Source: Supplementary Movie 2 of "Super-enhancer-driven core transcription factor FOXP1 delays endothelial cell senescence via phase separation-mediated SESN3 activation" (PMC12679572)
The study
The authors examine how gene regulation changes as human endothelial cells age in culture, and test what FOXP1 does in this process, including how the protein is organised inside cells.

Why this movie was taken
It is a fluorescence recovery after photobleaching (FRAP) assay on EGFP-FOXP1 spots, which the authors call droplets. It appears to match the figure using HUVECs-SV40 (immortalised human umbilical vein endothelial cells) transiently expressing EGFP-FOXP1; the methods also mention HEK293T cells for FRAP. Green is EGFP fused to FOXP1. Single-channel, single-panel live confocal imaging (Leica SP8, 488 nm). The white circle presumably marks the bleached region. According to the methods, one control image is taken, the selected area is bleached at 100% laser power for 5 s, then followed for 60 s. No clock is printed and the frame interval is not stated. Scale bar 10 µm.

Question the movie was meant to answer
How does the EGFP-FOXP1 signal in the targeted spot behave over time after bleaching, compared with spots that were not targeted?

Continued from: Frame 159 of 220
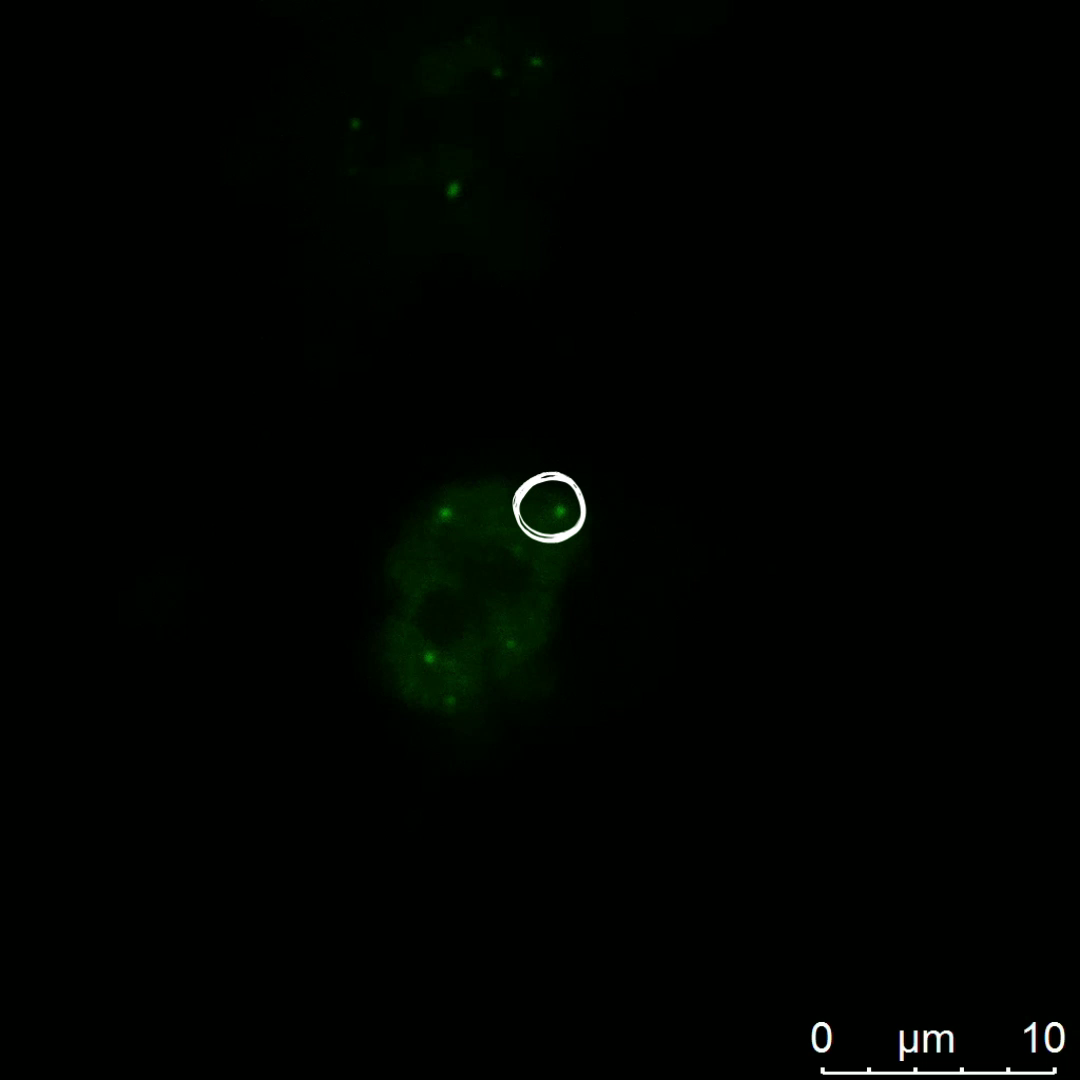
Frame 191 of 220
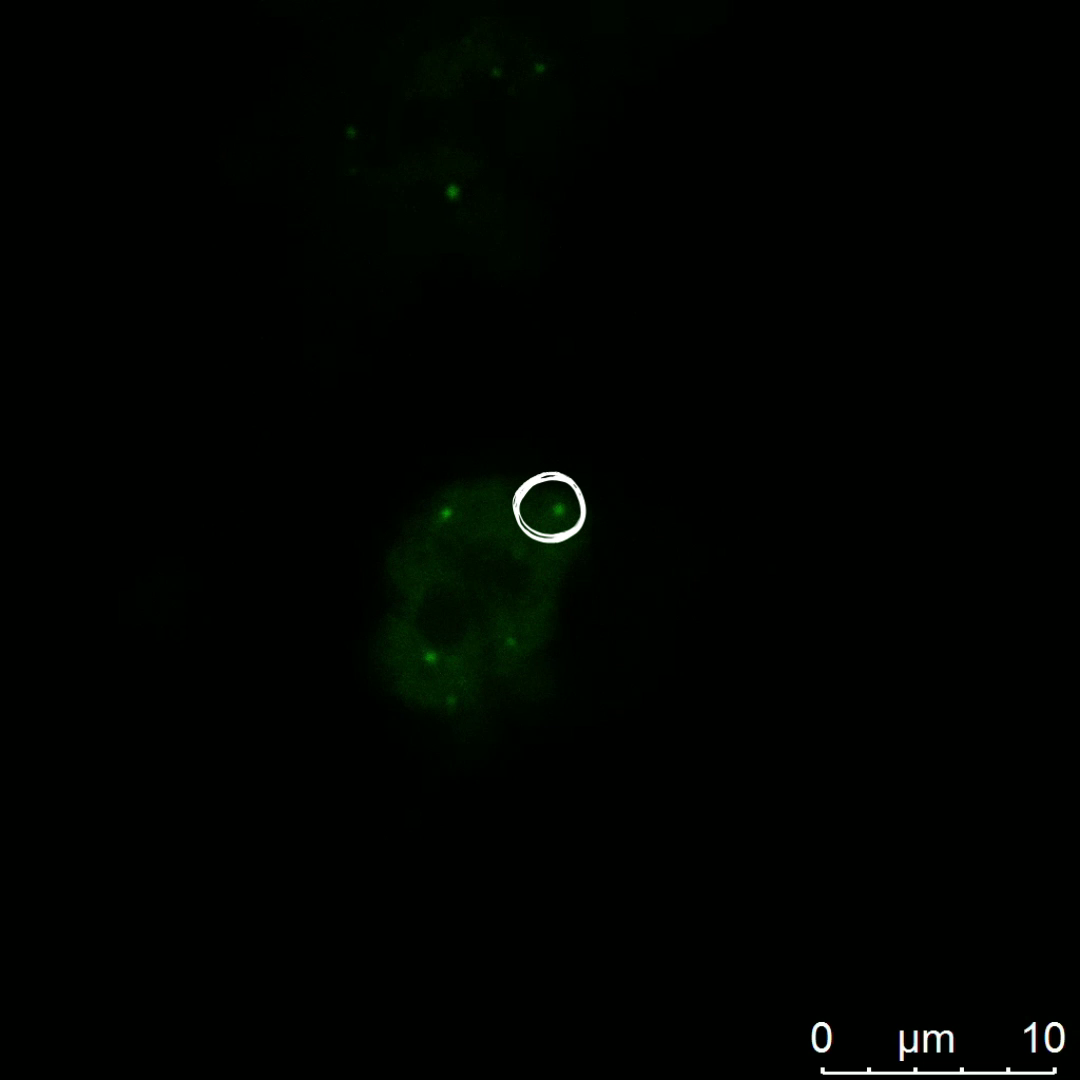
FOXP1 at the bleached focus has stopped gaining: its signal sags slightly, from about 37% to 33% of its original excess over the nucleoplasm, and stays near that of the two brightest untargeted foci. The long plateau suggests that the easily exchanged FOXP1 has largely been replaced, so any slowly exchanging protein would add little over this interval. Those two untargeted foci hold steady, so the small sag is more likely a slight axial shift of this focus or image noise than fading alone.

The faint focus just outside the circle weakens further, with flicker, continuing a decline to less than half of what it held just after the bleach. General fading is too small to explain this. It lies within the bleached zone, so dark FOXP1 exchanging in could contribute, and slow axial drift or real loss of FOXP1 from this small site could do the rest; the movie cannot separate them.

In the neighbouring nucleus, two foci shift 0.3–0.4 µm in partly different directions while the others barely move, so local chromatin motion or nuclear deformation probably carries them. All the clear foci stay separate, but they lie micrometres apart and move only tenths of a micrometre, so they hardly had a chance to fuse.

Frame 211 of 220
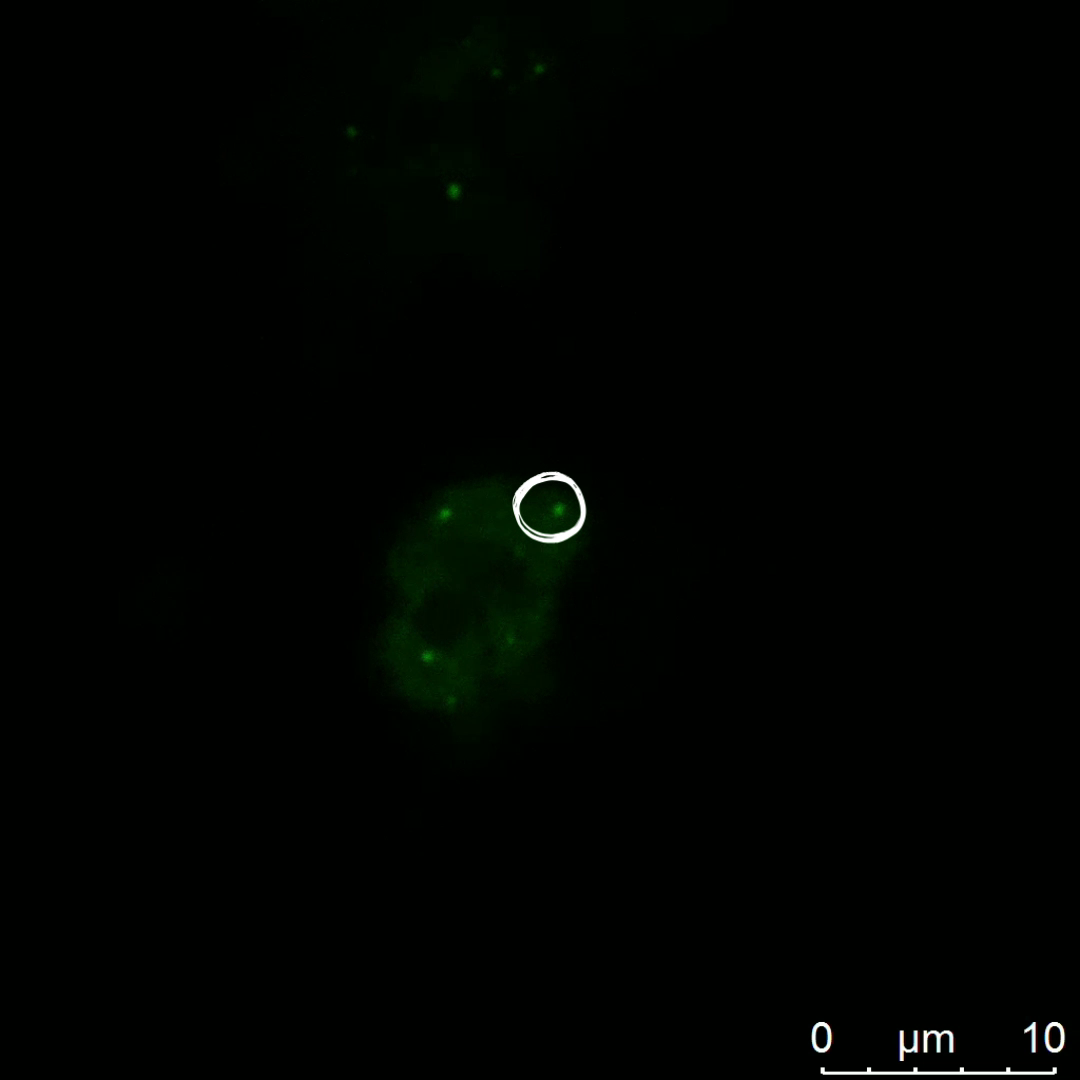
FOXP1 at the bleached focus remains at its plateau, with signal varying only slightly and staying comparable to the brightest untargeted foci in the same nucleus. The movie therefore nears its end with a clear but minor recovery: the focus has regained only about a third of its original excess over the nucleoplasm, or a little over 40% if the fading of the neighbouring nucleus is allowed for. The dilute pool within the circle is back to about 64%, while the far side of the nucleus is at about 87%, so bright and dark FOXP1 have still not fully mixed. Part of the shortfall is this depleted supply, but much of the FOXP1 in the focus probably exchanges slowly or not at all on this timescale, unless the focus has shrunk or shifted axially.

The untargeted focus on the same side of the nucleus, beyond the dark, probably nucleolar areas, becomes fainter and less distinct, while the targeted one holds. This is more likely a slight axial shift than general fading, although local loss of FOXP1 is possible. The brighter focus across from it moves about 0.1 µm outward, again a small, confined displacement.

No clear focus fuses or splits. The recovery shows that some FOXP1 molecules turn over within a persistent site, but does not distinguish a liquid-like condensate from clustered chromatin binding; in benchmarked systems, classical FRAP could not separate the two [PMC9758202].

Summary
FOXP1, a mainly repressive transcription factor, is split in this nucleus between a dilute nucleoplasmic pool and a few submicrometre foci, and it is depleted from probable nucleoli. Before bleaching (frame 1), the targeted focus is the brightest in the cell. By frame 21, the first image after the bleach, it keeps about 7% of its excess over the nucleoplasm, and the nucleoplasm is dimmed in a gradient that fades out beyond about 6 µm. Unbleached FOXP1 then enters the same site: the focus regains about 20% of its original excess by frame 41, gains more slowly but steadily through frames 71–131, and plateaus at about a third from about frame 151 to 211. No other focus fuses with it, so the supply is most likely the nucleoplasm, which itself refills inside the circle from about 41% to 64% of its original level. The site therefore persists while some of its molecules turn over. The depleted supply explains only part of the incomplete return; the rest suggests slowly exchanging FOXP1, unless the focus shrank or moved axially.

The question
The targeted focus loses nearly all its signal, then recovers in place to about a third of its original excess over the nucleoplasm, or a little over 40% after allowing for fading in the neighbouring nucleus. Its starting brightness reaches the display ceiling, so these are upper bounds. Untargeted foci show no such loss and return. Those nearest the bleach drop by about a quarter to a third at once, and all in this nucleus drift down over the movie, as do the neighbouring nucleus's foci on average, probably through acquisition fading, exchange with dark FOXP1 and axial movement. Frames 1, 21 and 41 show the loss and early recovery; frames 71–131 the slower gain; frames 159–211 the plateau. Each image is held for ten frames, giving 20 images after the bleach. If these span the stated 60 s they are about 3 s apart, and half of the recovery takes roughly 10 s. The kinetics rest on one focus and an inferred clock. Recovery shows exchange; it does not establish a liquid droplet, since classical FRAP does not separate droplets from binding to clustered sites [PMC9758202].

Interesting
1. The neighbouring nucleus has foci despite a very faint dilute pool (frame 1 onward). Chromatin sites or partner proteins may seed them, rather than FOXP1 concentration alone. In other cells, full-length FOXP1 puncta coincide with DNA-rich regions, yet a mutant with impaired DNA binding also forms dense puncta [PMC13252117], so DNA binding may not be required. Confidence is low, because that nucleus may be partly out of focus. Z-stacks across expression levels, endogenous tagging and a DNA-binding mutant would test this.

2. The bleached nucleoplasm mixes slowly: at frame 21 it is at about 41% of its original level inside the circle and 97% on the far side, and at frame 211 still about 64% against 87%. Regions 3–6 µm away lose signal meanwhile, by somewhat more than the neighbouring nucleus fades. Transient chromatin binding may slow FOXP1 mixing and limit refilling. The gradient is clear; its cause is uncertain. Bleaching nucleoplasm alone, FRAP of small parts of larger foci, and single-molecule tracking of wild-type and DNA-binding mutant FOXP1 would help.

3. Foci move separately without fusing; one in the neighbouring nucleus travels about 0.6 µm between frames 101 and 131, while others barely move. Local chromatin motion or nuclear deformation may carry them. In the bleached nucleus the nearest foci lie over 2 µm apart, so this minute hardly tests fusion; in the paper's 30-minute movie of a nucleus crowded with larger foci, touching foci do merge. The relative motion is fairly certain, tethering is not. Tracking foci with labelled chromatin and lamina in 3D would test it.

